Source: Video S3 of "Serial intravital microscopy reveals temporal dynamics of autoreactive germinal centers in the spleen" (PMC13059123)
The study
The authors implant a glass-covered abdominal imaging window over the mouse spleen and use two-photon microscopy to image the same organ repeatedly in living, anaesthetised mice over about two weeks.

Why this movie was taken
It is part of testing which kinds of cell movement can be filmed through the window, here around blood vessels. It is a fast (free-run) single-plane time-lapse. Vessels are labelled by intravenous 70 kDa FITC-dextran (green). The mouse is most likely a CD8a-cre;tdTomato reporter, so red should mark CD8 T cells; the text available does not give the colour key. Blue may be collagen second-harmonic signal (not confirmed). Whether this mouse also received CFSE-labelled B cells (also green) or any drug treatment is not stated. The meaning of the fixed white arrow is not given. Single panel, 280 frames; the printed clock runs 00:00 to 03:04 (read as min:s), about 0.66 s per frame. Scale bar 10 µm.

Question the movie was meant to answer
How do individual lymphocytes, including CD8 T cells, behave in and around splenic blood vessels, and can this be followed through the window?

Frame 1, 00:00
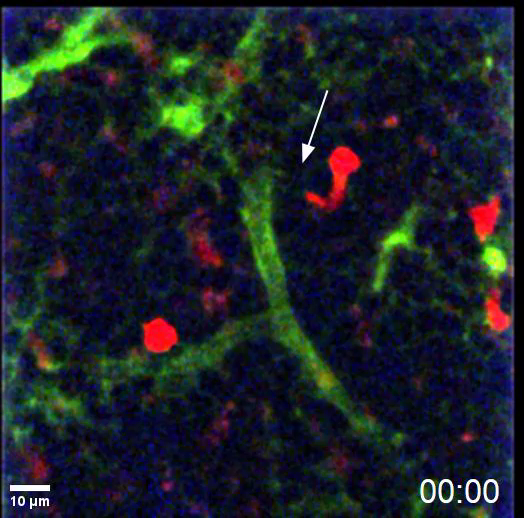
The spleen filters blood and samples it for antigen. Arterioles feed fine capillaries, many of which, from other work, open into the red-pulp meshwork, so lymphocytes can pass between blood and tissue without the specialised venules that lymph nodes use. T cells also crawl through the tissue, pushing an actin-rich front forward while myosin contracts the rear. The experiment asks whether such behaviour can be followed cell by cell around perfused vessels.

Here FITC-dextran fills a branched, capillary-calibre vessel about 6–7 µm wide, narrow enough that a lymphocyte would nearly plug it. The continuous filling shows the lumen is open to plasma, but one frame cannot show flow. Nearby, a tdTomato cell, probably a CD8 T cell, lies outside the labelled lumen with a rounded body and a thin, bent process extending toward the vessel. That shape suggests a migrating cell, though the process could be a leading protrusion or a trailing uropod. Another tdTomato cell, beside the side branch, is compact and nearly round, so it may be resting, or cut across by the single optical plane. The bright compact green bodies could be dextran-laden phagocytes, vessel cross-sections or CFSE-labelled B cells. Fainter red patches are probably out-of-focus cells or autofluorescent macrophages.

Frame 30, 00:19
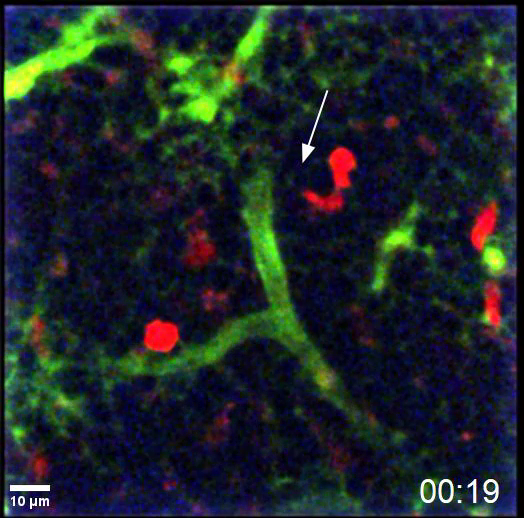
The T cell beside the vessel is shifting its contents into its bent process while the far tip stays almost in place. The outer part of the process thickens, the neck next to the rounded body fills out, and the link between them thins until it nearly leaves the optical plane. The body shrinks slightly. This favours a leading protrusion over a uropod: probably actin holds the front in a gap while myosin squeezes the bulky rear and nucleus after it. The two tdTomato cells flanking the compact dextran-bright body also lengthen, while the round cell by the side branch hardly changes, so motility differs from cell to cell.

The large irregular dextran patch near the upper vessel segment breaks into streaks and refills within seconds, while nearby vessels keep their outlines. That is too fast for a B cell or a settled phagocyte, correcting my earlier guess. More likely, plasma is moving through open spaces, intermittently displaced by unlabelled blood cells.

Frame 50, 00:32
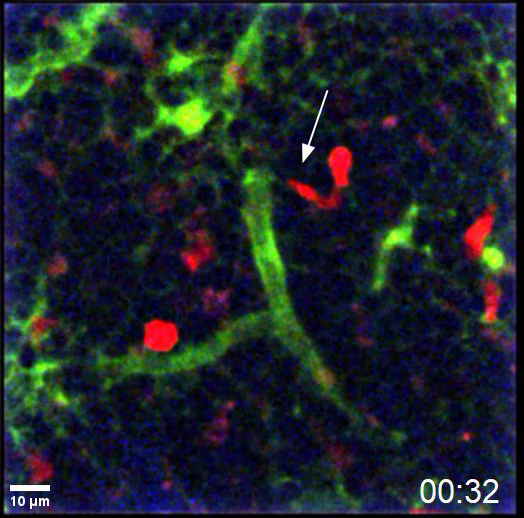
The T cell beside the vessel has now committed to its leading protrusion. The tip that had been almost still pushes about 5 µm toward the upper end of the capillary, most clearly late in the interval, a rate near 25 µm/min. The rear body narrows to a teardrop but barely moves, so the front advances first, probably by actin polymerisation, while the nucleus waits in the bulky rear. The tip still stops short of the dextran-filled lumen, so this is not entry. The round T cell by the side branch stays put.

The upper two vessel segments stay bright until about 00:30, then dim almost together at 00:31–00:32; the outer one keeps brighter edges around a darker, mottled lumen. Red cells exclude dextran, so they have probably displaced plasma-rich blood in both segments; a small focus shift could contribute. The nearby dextran patch settles into a branched shape and stays fairly bright, so it may hold trapped plasma, but a dextran-laden phagocyte, which I dismissed too firmly, is possible again.

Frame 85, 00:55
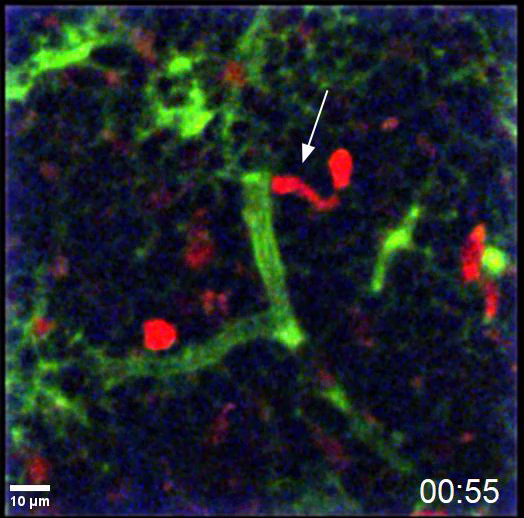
The T cell beside the capillary keeps moving front-first, and its leading end has now reached the vessel's outer margin. The tip advances steadily by 5–6 µm (roughly 14 µm/min, little more than half its previous pace) and swells from a point into a blunt lobe, while the teardrop rear hardly moves. Cytoplasm is probably flowing forward past the bent neck, with the nucleus still in the rear. The lobe meets the dextran edge without indenting or entering the lumen, so it may be probing the wall or simply be blocked by it.

The outer vessel refills brightly by 00:43–00:47 and darkens again by 00:51, supporting passing plasma and red-cell columns. The neighbouring dextran patch gains a bridge and then borders a dark, cell-sized space, which favours plasma around unlabelled cells.

The lower branch carries blood cells too. At 00:35 a faint tdTomato tinge runs along the main capillary and this branch for a single frame, possibly a labelled cell passing too fast to resolve. From 00:54 a sharp-ended dextran-free gap opens just past the fork and is about 12 µm long by 00:55, with bright plasma backed up behind it. An unlabelled leukocyte or tight red-cell stack has probably lodged there.

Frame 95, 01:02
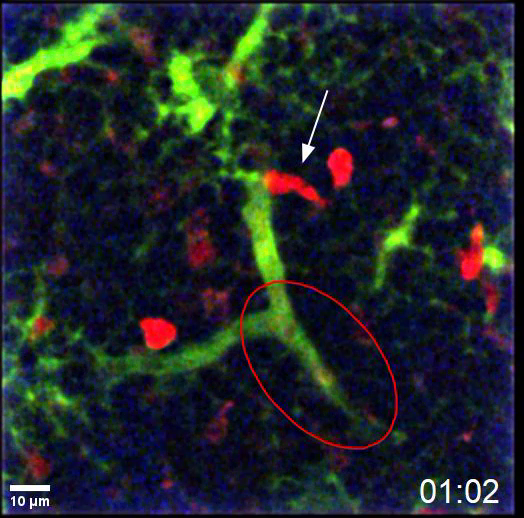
A blood cell lodged in the lower capillary branch now comes free. The dextran-free gap just past the fork, 12–13 µm long, stays put until 00:56 with bright plasma backed up against it. Its trailing edge then jumps about 13 µm away from the fork within one frame, very roughly 20 µm/s, and bright plasma reaches the branch's far end by 00:57. An unlabelled leukocyte or a train of red cells probably held up flow for about two seconds. The lumen then dims but stays continuous. The authors now circle this branch, where a faint tdTomato-tinged spot, present since the first frame, stays put; it could be a slow cell, or something in or beside the wall. At 01:02 the main capillary takes on a brief tdTomato tinge, so a labelled cell may be arriving from upstream.

The T cell's front lobe pushes about 2 µm further and now overlaps the dextran edge, which shows contact or overlap in depth, not entry. Its rear end retracts and the link to the round body disappears by 01:02. The crawling part gains area while the round body loses none and does not move, so its new material comes from outside the plane rather than from that body. Two separate cells now seem likelier than my one-cell account.

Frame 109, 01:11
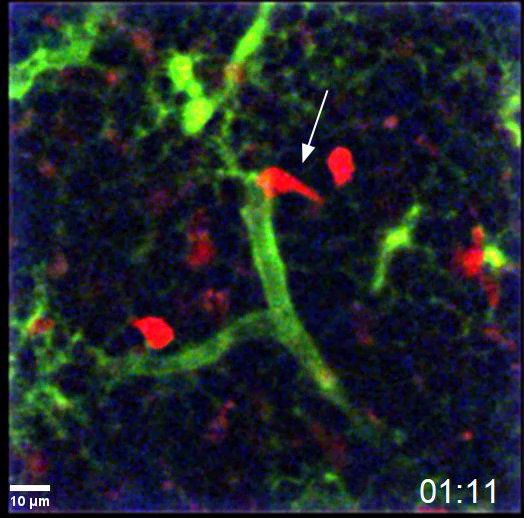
The lower capillary branch now carries tdTomato cells, probably CD8 T cells in the bloodstream, and their movement away from the fork is caught. The first fills the lumen at the fork at 01:02, displacing dextran, and one frame later, at 01:03, lies about 15 µm further on with bright plasma behind it; by 01:04 it is gone. A second, drawn out just past the fork at 01:05, is about 15 µm further along at 01:06 and gone by 01:07. Both advance at roughly 20–25 µm/s, and both are stretched to about 10 µm or more, as fits single-file passage through so narrow a lumen. Carriage by the blood explains this; crawling along the wall would be far slower. The faint stationary spot persists after each passage, so it is separate.

The crawling T cell is about a hundred times slower: its front broadens and overlaps the capillary edge by another 1–2 µm, while its tapered rear follows by about 1 µm. Entry remains unproven. The detached round body stays put, strengthening the two-cell reading.

The round T cell by the side branch grows a short point away from the vessel, so it may be starting to polarise.

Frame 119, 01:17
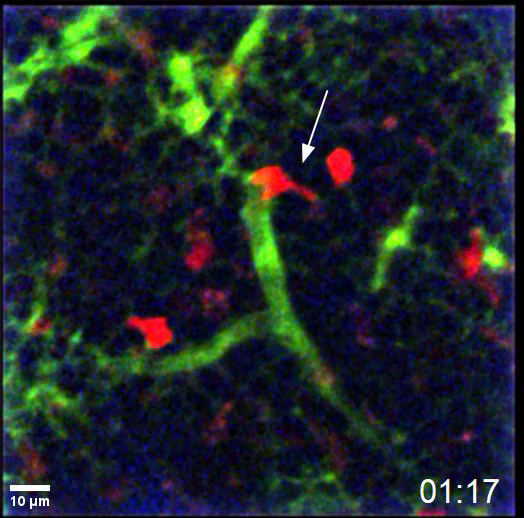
The T cell at the capillary has drawn most of its bulk forward, leaving a thin trailing tail. Its front advances roughly another 1–2 µm and broadens across the upper end of the lumen, while the middle narrows sharply and the rear tip retracts by a similar distance. Myosin contraction has probably squeezed the cell contents, and perhaps the nucleus, past the former neck, so the tail now resembles a uropod. TdTomato and dextran overlap at the blunt front, but a single plane cannot separate entry from lying over the wall.

The T cell by the side branch is now clearly polarising: its short point becomes a blunt protrusion directed away from the vessel, while the body becomes angular but stays put. This is probably actin-driven extension before the body moves.

In the main capillary, a bright plasma stretch borders a darker one by 01:17, and the outer vessel brightens and then breaks into streaks, consistent with continuing plasma and blood-cell traffic. No further tdTomato body is evident in the lower branch.

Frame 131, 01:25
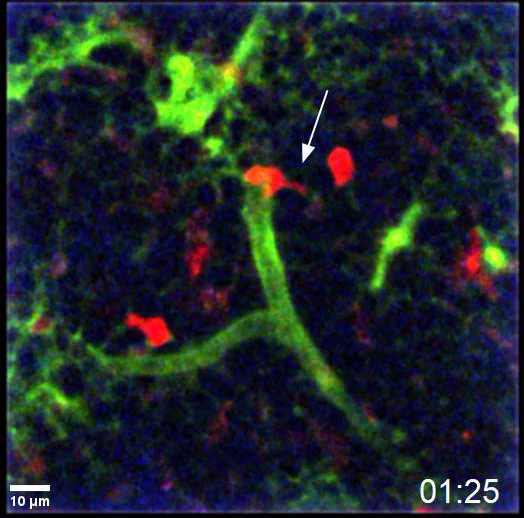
The T cell at the capillary is now shortening from behind: its thin tail retracts steadily by about 3 µm in 8 s, while the front gains only 1–2 µm. Myosin contraction is probably reeling in the uropod after most of the cell has moved forward. The front now spans the upper end of the lumen with broader dextran overlap, but lying over the vessel in depth still fits as well as entry.

An unlabelled blood cell or tight red-cell stack crosses into the side branch at 01:18. A dextran-free gap about 6 µm long, roughly one cell length, sits just past the fork for a single frame, with very bright plasma ahead of it, and by the next frame the lumen is continuous. A body leaving within 0.7 s is passing rather than lodged, and neighbouring walls stay crisp, so focus is not the cause.

The T cell by the side branch lengthens its protrusion into a small knob behind a slight neck. The bulk of the body stays put, so it probably continues to polarise without yet migrating.

The irregular dextran patch stays two-lobed until 01:24, then broadens sideways by 01:25. Sudden plasma filling of open space around blood cells fits better than a phagocyte reshaping, though a small focus shift may contribute.

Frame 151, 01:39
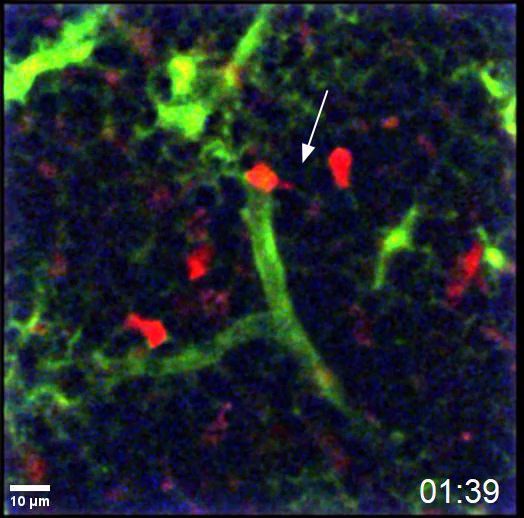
The T cell at the capillary has nearly finished gathering itself: its tail retracts by about 3–4 µm while the front holds still, leaving a compact body roughly 8 µm long with a short tail at the vessel's upper end. Myosin is probably still pulling in the uropod, but the front has stopped advancing. The cell's area in this plane also falls by about a third, so it is rounding up or partly moving in depth. It may have adhered or met a barrier; entry remains unproven.

At 01:29 another unlabelled blood cell passes down the lower branch: a dextran-free gap about 6 µm long sits just beyond the stationary tdTomato spot for one frame, with bright plasma on both sides, and is gone by the next.

The other T cells change shape more than position. The round, detached body becomes pear-shaped with a narrower end, so it may be polarising too. The cell by the side branch fills its neck and broadens its protrusion, suggesting cytoplasm flowing forward. The tdTomato signal beside the compact dextran-bright body lengthens away from it.

The irregular dextran patch splits at 01:32, rejoins by 01:34, fragments at 01:37 and refills by 01:39. The outer vessel is bright during the first split and mottled during the second, so focus alone fits poorly; plasma displaced by blood cells fits better.

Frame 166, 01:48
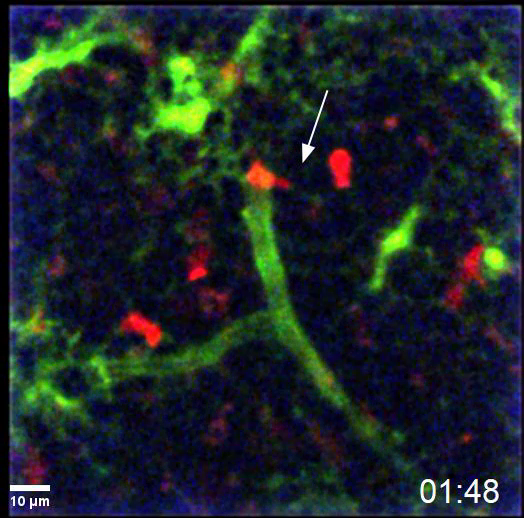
Flow in the lower capillary branch stalls for about four seconds and then reopens. From 01:40 to 01:44 a bright plasma column stops sharply at the faint, stationary tdTomato spot, and a dextran-free gap about 6 µm long stays in the same place just beyond it in every frame. By 01:45 the column has dimmed and dextran again continues downstream. An unlabelled leukocyte or red-cell stack has probably lodged there, where the branch tapers; the spot may be a cell that narrows the lumen further. The side branch stays filled meanwhile, so the hold-up is local to one daughter branch.

The T cell by the side branch is starting to move away from the vessel. Its protrusion swells until the cell is dumbbell-shaped, the tip gains about 1 µm and the rear withdraws by 1–2 µm, so contents are probably being squeezed forward.

The T cell at the capillary stays put and keeps a short, thicker tail.

The side branch now leads into dextran-outlined, cell-sized spaces. That would fit a capillary opening into red-pulp meshwork, but a small focus shift may have revealed them.

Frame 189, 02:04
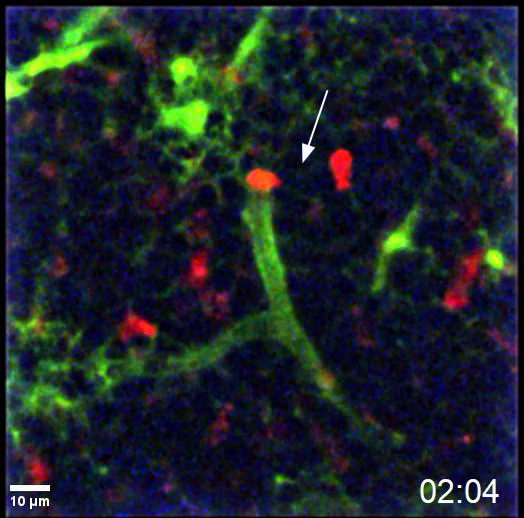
A tdTomato cell, probably a circulating CD8 T cell, now passes into the side branch. At 01:52 it fills the lumen just beyond the fork, with bright plasma ahead of it; one frame later it is fainter and about 11 µm further from the fork, and by 01:53 it is gone, a speed near 17 µm/s. Labelled cells can therefore take either daughter branch, and blood still flows past the T cell lying across the capillary's upper end, which does not plug it.

That T cell finishes reeling in its uropod. The short tail persists until about 01:58, then its last 2 µm or so shorten into a smooth oval. The front gains nothing, so rear contraction probably outlasts forward protrusion; the cell may be attached or blocked, and entry remains unproven.

The T cell by the side branch also draws in its rear, by roughly 1–2 µm, but its front dims, so it may be turning out of the plane rather than advancing. Beside the compact dextran-bright body, the two tdTomato patches become one elongated profile with a brighter far end, suggesting one cell shifting its contents away.

The bright dextran outline at the side branch's far end persists, so it was not a momentary flicker. An open capillary ending remains possible but unconfirmed.

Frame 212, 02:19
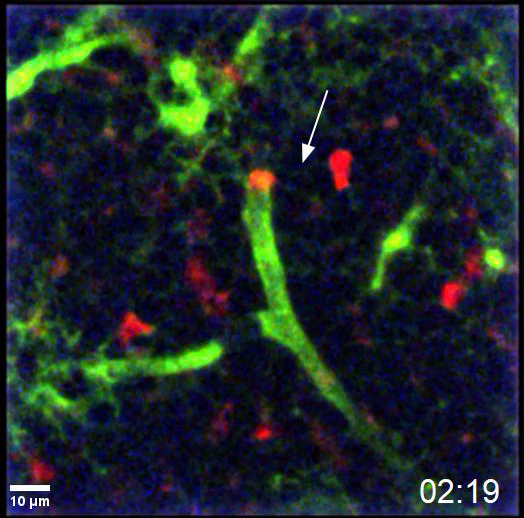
The side branch now carries what is probably an unlabelled leukocyte squeezing through in single file. The lumen is evenly filled until 02:16. At 02:18 a dextran-free gap opens just beyond the fork, and by 02:19 it is about 10 µm long, with sharp ends and bright plasma on both sides, and has shifted some 5 µm away from the fork. A tight stack of red cells could also do this. A focus shift fits poorly, since the neighbouring walls stay crisp. The bright column ahead of the gap runs up to the dextran-outlined spaces, mildly reviving the open-ending idea.

In the lower branch, plasma brightens at 02:06 and 02:12–02:13 and dims between, consistent with alternating plasma and red-cell columns. At 02:12 the column briefly ends just beyond the stationary spot, where flow stalled before.

The T cell at the capillary draws in its remaining point by 1–2 µm and rounds up, without advancing; entry remains unproven. Beside the compact dextran-bright body, the elongated T cell concentrates its signal at the far end as the connection thins, so it may be moving away, or two cells may overlap. Another tdTomato spot appears below the side branch by 02:12 and stays, probably a cell rising into the plane.

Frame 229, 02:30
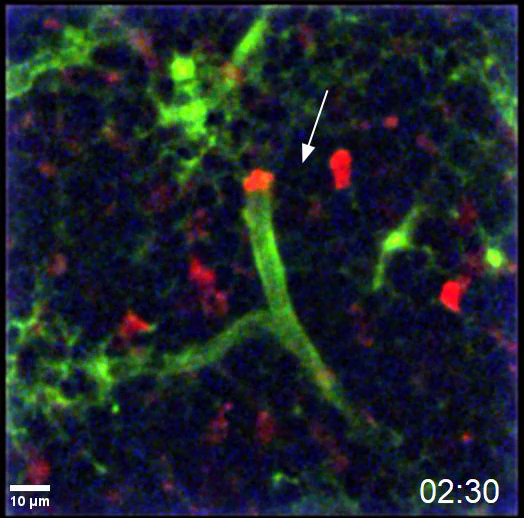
Blood cells keep passing through both capillary branches, always away from the fork. The dextran-free gap in the side branch moves steadily outward from 02:19 to 02:20, at roughly 15 µm/s, with bright plasma filling in behind it; by 02:21 plasma fills the lumen, and then that too dims. At 02:26 a short dark break enters the lower branch just past the fork and creeps outward by about 8 µm, at only some 6 µm/s, before clearing by 02:28. An unlabelled leukocyte or red-cell stack probably squeezed along slowly there. At 02:29 a faint tdTomato streak runs along the side branch for one frame, possibly a labelled cell passing too fast to resolve.

The T cell at the capillary stays put but becomes angular, then lobed, spreading slightly beyond the lumen's edge. Its cortex is probably still active without net migration; its dextran overlap is about unchanged and gives no support for deeper entry.

Beside the compact dextran-bright body, the T cell's far end enlarges while the link fades, consistent with contents moving forward or part of the cell leaving the plane. The spot below the side branch dims and blurs, so it is probably shifting in depth.

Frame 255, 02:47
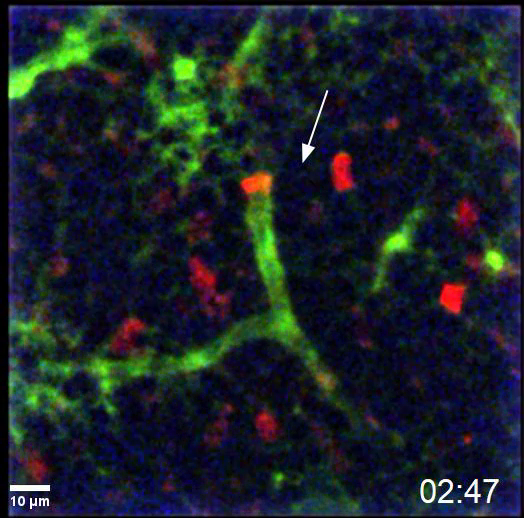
Flow in the lower capillary branch stalls again, this time just past the fork. The lumen is continuous at 02:33. From 02:35 to 02:38 a dextran-free gap roughly 7 µm long stays almost in place, with bright plasma on both sides, then moves off down the branch. By 02:39 plasma has refilled the lumen, and by 02:41 it has dimmed. An unlabelled leukocyte or tight red-cell stack probably lodged at the narrow entrance for about four seconds, upstream of the faint tdTomato spot, so that spot cannot be what held it. The authors circle the branch over this stretch.

The T cell at the capillary only reshapes, from lobed to a flatter block across the lumen's end, suggesting continued cortical activity without entry. The detached T cell narrows from pear-shaped to a rod in place. The T cell by the side branch fades and shrinks, probably leaving the plane, while the spot below that branch brightens again and another tdTomato cell appears near the compact dextran-bright body by 02:39.

The outer and upper vessels and the irregular dextran patch are dim together from about 02:32 and refill together by 02:42, while the main capillary keeps its brightness. They probably share a supply that ran low in plasma. At 02:47 the side branch appears to continue past its neighbouring spaces, weakening the open-ending idea.

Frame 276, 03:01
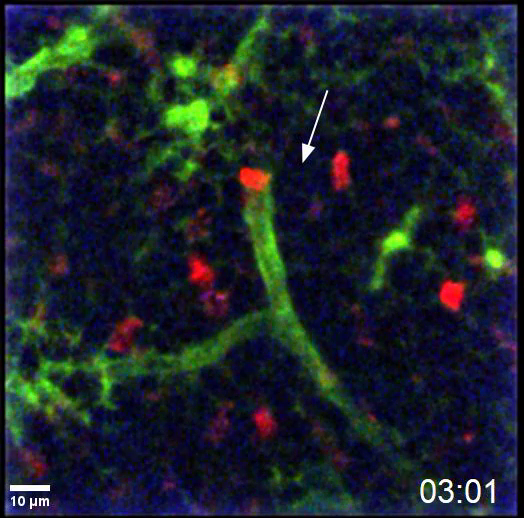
Blood-cell columns keep moving through both branches, alternating with plasma, while the T cells nearly stand still. The side branch carries brief plasma columns at 02:51 and again from 02:58 to 03:00, and is dim between and after. In the lower branch, a dextran-free gap roughly 6–7 µm long stays just past the fork from 02:55 to 02:57, with bright plasma beyond it. By 02:58 the lumen is continuous again, so another unlabelled leukocyte or short red-cell stack probably lodged there for about two seconds, at the same entrance as before. The tdTomato spot further down remains and does not lastingly block flow.

The irregular dextran patch fills to a compact shape by 02:54, shrinks at 02:56 and refills by 03:00 in the same place. This repeated filling of one site again favours plasma exchanged around blood cells over a phagocyte reshaping.

The T cell at the capillary only rounds its corners. Its dextran overlap weakens, which gives no support for entry, though a slight focus shift may contribute. The rod-shaped T cell narrows a little without migrating.

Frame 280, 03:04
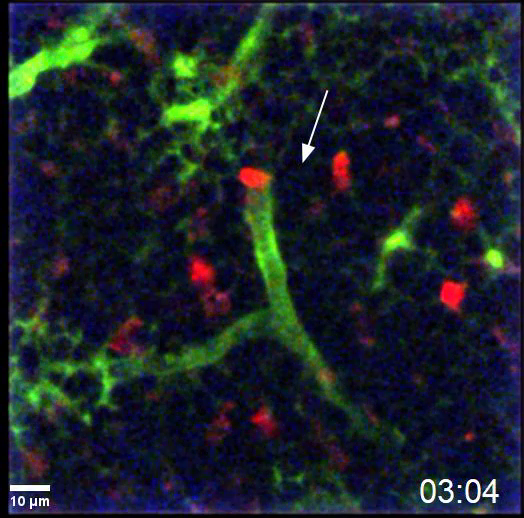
The upper vessel now appears to feed plasma directly into the irregular dextran patch, which would explain its repeated filling and emptying. The patch stays compact until 03:02, fragments at 03:03, and by 03:04 becomes a narrow band that meets the vessel's end, with dextran outlining dark, cell-sized spaces beside it. The patch also tended to fill and empty along with this vessel through the movie, not with the main capillary. This resembles a capillary emptying into red-pulp meshwork, where blood cells displace plasma. However, a small focus shift may have revealed the connection, and an open ending is not proven.

The T cells barely change over these three seconds. The one at the capillary stays across the lumen's upper end, and the rod-shaped one shows only a slight waist. The tdTomato spot in the lower branch also persists.

Across the movie, blood cells cross a branch within a second or two or lodge for two to five seconds, while tissue T cells crawl or reshape over tens of seconds. The window resolves both behaviours, but T-cell entry into a vessel was never demonstrated.

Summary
The spleen brings blood and lymphocytes together by passing blood through narrow vessels into an open red pulp, where arterioles release T cells (PMC7237890). Here a forked capillary, about 6–7 µm wide above the fork and narrower below it, carried plasma alternating with dextran-free gaps, probably unlabelled leukocytes or red-cell stacks, always moving away from the fork. In the side branch they passed without pausing (01:18, 02:18–02:20). In the lower branch some passed (01:29), one crept (02:26–02:27) and others lodged for two to five seconds (00:54–00:56, 01:40–01:44, 02:35–02:38, 02:55–02:57). TdTomato cells, probably circulating CD8 T cells, crossed the lower branch at 01:02–01:03 and 01:05–01:06 and the side branch at 01:52, at roughly 15–25 µm/s; faint streaks at 00:35 and 02:29 may be faster ones.

Outside the lumen, one T cell advanced front-first toward the capillary (00:19–01:02), reached its edge near 00:55, drew in its tail by about 02:04, then stayed across the lumen's upper end to 03:04. That order suggests actin-driven protrusion followed by myosin-driven retraction. It was probably separate from the round cell it first seemed joined to. The T cell by the side branch was round at 00:00, polarised from about 01:02, shifted several micrometres away and then faded, probably out of the plane. Other T cells mostly reshaped in place.

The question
Partly answered. The window resolves two behaviours: cells carried by blood through a branch within a second or two unless they lodge (00:54–00:57, 01:02–01:07, 01:52–01:53, 02:18–02:21), and tissue T cells crawling or reshaping over tens of seconds (00:19–02:04). The T cell's approach and arrest are clear at 00:00, 01:02, 01:39 and 02:19.

Entry into or exit from a vessel is not shown: dextran overlap in one plane, as at 02:19, cannot separate a cell in the lumen from one lying over it. Blood cells kept coming past the arrested T cell (01:52, 02:18, 02:26), so it did not plug the flow. CD8 identity rests on the likely reporter, most passing cells are unlabelled, and one field for three minutes cannot show how typical this is.

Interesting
1. The crawling T cell stopped at the capillary's upper end and stayed for over a minute. Arrest is fairly certain; its cause is not. It may have adhered to the wall, be blocked, or have moved partly in depth. In other work, T cells attach to perivascular stromal cells outside splenic vessels and crawl along them (PMC7237890), which could also fit. Fast z-stacks with labelled endothelium and stroma would place the cell, and integrin blockade would test adhesion.

2. The irregular dextran patch near the upper vessel repeatedly filled, fragmented and opened around dark, cell-sized spaces (01:32–01:39, 02:45–03:04), and dimmed and refilled with that vessel (02:32–02:42). It could be an open capillary ending where blood cells displace plasma. I am moderately confident of exchange, less so of an open end, because small focus shifts are not excluded. Labelled red cells, endothelium and macrophages, imaged in volume, would test this.

3. Flow in the lower branch stalled at two places: just past the fork, and just beyond a faint stationary tdTomato spot. The stalls are clear; their cause is not. A leukocyte too large for the tapering lumen is my guess, and the spot cannot explain the stalls upstream of it. In mouse brain, most capillary stalls also last under about 8 s (PMC10495839). Labelled leukocytes and red cells, with line scans along the branch, would show what lodges.

